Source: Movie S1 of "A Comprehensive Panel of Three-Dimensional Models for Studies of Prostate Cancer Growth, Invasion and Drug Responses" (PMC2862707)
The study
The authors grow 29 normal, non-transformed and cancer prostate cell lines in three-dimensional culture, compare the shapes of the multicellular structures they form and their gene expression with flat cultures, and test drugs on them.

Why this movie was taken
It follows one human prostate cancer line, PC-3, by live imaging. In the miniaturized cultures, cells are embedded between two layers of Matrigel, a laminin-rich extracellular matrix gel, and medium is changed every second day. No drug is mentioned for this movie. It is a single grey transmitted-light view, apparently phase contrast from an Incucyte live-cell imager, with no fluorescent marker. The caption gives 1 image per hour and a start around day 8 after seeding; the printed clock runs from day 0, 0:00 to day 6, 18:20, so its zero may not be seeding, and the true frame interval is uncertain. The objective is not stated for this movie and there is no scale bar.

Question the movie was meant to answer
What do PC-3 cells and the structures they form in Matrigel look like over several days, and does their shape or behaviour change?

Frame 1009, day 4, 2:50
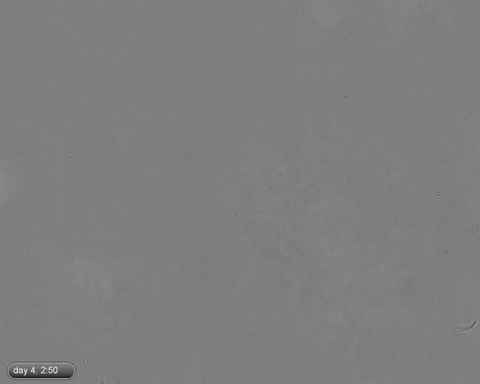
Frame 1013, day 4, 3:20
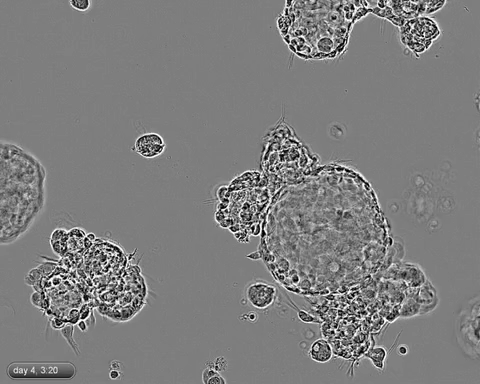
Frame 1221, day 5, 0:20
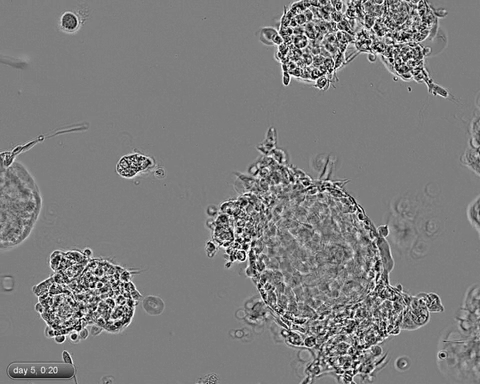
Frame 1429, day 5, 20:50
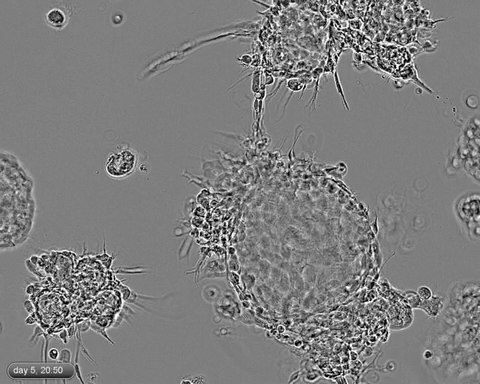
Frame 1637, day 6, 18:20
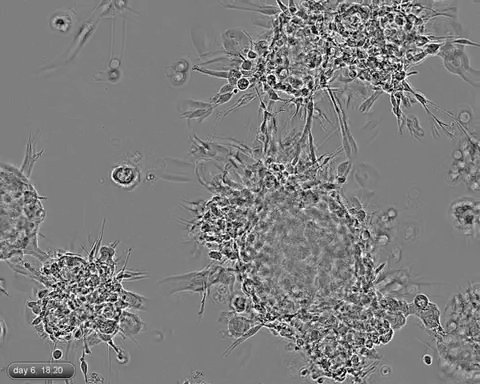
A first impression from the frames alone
Facing colonies extend toward each other, and the same gap is spanned twice. Seen: on day 4 the partner's upper process and a spindle on the top spheroid nearly meet. The contact is lost in the retraction, then a file of cells crosses the gap on day 5, followed by additional strands on day 6. Inference: traction-aligned matrix or a leftover track may guide cells, with chemical attraction also possible. Re-use of one site argues mildly against chance, but only a few gaps are in view.

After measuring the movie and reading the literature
Withdrawn cancer cell strands grow back alike
In a gel culture of prostate cancer cells, a thin process that had reached a neighbouring colony pulled back, left a faint mark in the gel, and hours later grew out again close to the same path; a second process did the same, and a third left a mark that was not seen to be used again.

What cannot be decided comes first: nothing here labels the gel, shows depth or disturbs the gap, so neither attraction nor guidance by a track is tested. The observation itself holds, for one gap in one movie.

PC-3 colonies turn spiky late in the film. On day 4 a process from the top spheroid and one from below face each other; the top one shortens to a stub and the lower one reaches its flank at frames 1162-1165. The lower process withdraws from 1168 to about 1195, regrows from 1240, touches the same lobe at 1309-1315, and becomes a file of cells by 1390-1420. More strands form elsewhere on day 6, and one tip-to-tip contact at 1450 parts again.

In the emptied gap a faint line lies on the old path. It exceeds every control offset in 15 of 17 frames, and an unguided line search finds it. The second path runs about 3.5 px from the first, but 3 of 9 single-frame estimates fall on the other side, and no clean earlier baseline exists. To the right, another process re-extends three times after three clear withdrawals, the last only partly, and parallel lines with dots remain when it is gone. A neighbouring branch also left faint lines but was not seen to regrow there. So 2 of 3 marked sites were retraced.

Retracing is seen; steering is not. The stump in the gap never vanished, so the second crossing is probably the same process growing again, and the first reader's argument against chance is weak. I put guidance by the residue at about 45%, and plain regrowth at about 40%.

Attraction between colonies is unresolved. Protrusions are slightly denser on facing edges (16 per 2238 px against 20 per 4182 px), but the longest point to open gel in all four frames measured.

The withdrawal may follow feeding: blank images and a position jump suggest handling, and the paper says fresh medium partly reverts the change. Against that, only the top complex shows a clear fall in protrusion area. The passages read and Figs 1, 2 and 7 contain no bridge or retracing; the other figures were not opened.

Trails from retracting protrusions that later cells follow are published for breast cancer cells (PMC9091308). What is left is a small new case: colony-attached PC-3 processes regrowing near their own residue, cause untested.

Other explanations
1. Persistent stump simply regrows, no guidance. For: stump and pointed apex always present; unused third track. Against: upper part curves to the same lobe flank; three re-extensions on one line at the right. ~40%.
2. Attraction or traction alignment between facing colonies. For: facing contacts at 1162 and 1450; pooled protrusions 16 per 2238 px facing edge and 20 per 4182 px open edge (7.1 v 4.8 per 1000 px); tilt toward neighbour medians 9, 5, 23, 21 degrees (n = 6, 5, 7, 4). Against: frames not independent, counts tiny, bridge partly lost in the body mask; longest protrusions point to open gel in all 4 frames (39, 45, 82, 52 px v 23, 25, 24, 18 px). Unresolved, ~20% as an added influence.
3. Chance contact in general outgrowth: adequate for the meeting of colonies and for the day-6 strands, ~60% for those.
4. Artefact: repeats, focus shifts and drift are real; a pre-existing line in the gel is not excluded because the earlier baseline was contaminated. ~10-15% for the residue only; the two crossings themselves are plain to see.

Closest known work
Nearest opened: PMC9091308 (passages). MCF10CA breast cancer cells leave hyaluronan- and vesicle-rich trails from retracting protrusions; followers path-find along them; similar trails stated in 3D. Same: residue with dots, later use. Differs: breast cells, followers tracked singly, hyaluronan removal tested. Left as new: only that a colony-attached PC-3 process in Matrigel withdraws and regrows near its own residue, 2 of 3 sites, cause untested.
PMC2862707 (source, opened): chain invasion and partial reversal on feeding, no retracing found.
PMC8378843 (passages): paired A549 spheroids on collagen spread differently from single ones; no bridge or re-use.
Abstract only: PMC8887745 (aligned collagen biases invasion), PMC10729874 (collagen microtracks), PMC6863396 (rear retraction in 3D).
Gaggioli 2007 (tracks behind fibroblasts) seen only as cited in PMC9091308.

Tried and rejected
Whole-frame drift correction mixed growth with stage motion; replaced by lobe tracking. Automated protrusion angles: too few, bridge partly missed, no directional claim. Thin-protrusion area as a test of retraction in all colonies: only the top complex falls, which does not support a field-wide retraction and so weakens the feeding account. Pre-crossing baseline (1020-1045): contaminated by the early spindle. Single-frame ridge picks of the second path scatter. 'Four bouts' at the right-hand site narrowed to three re-extensions. The right-hand process does not clearly join the colony at the edge.

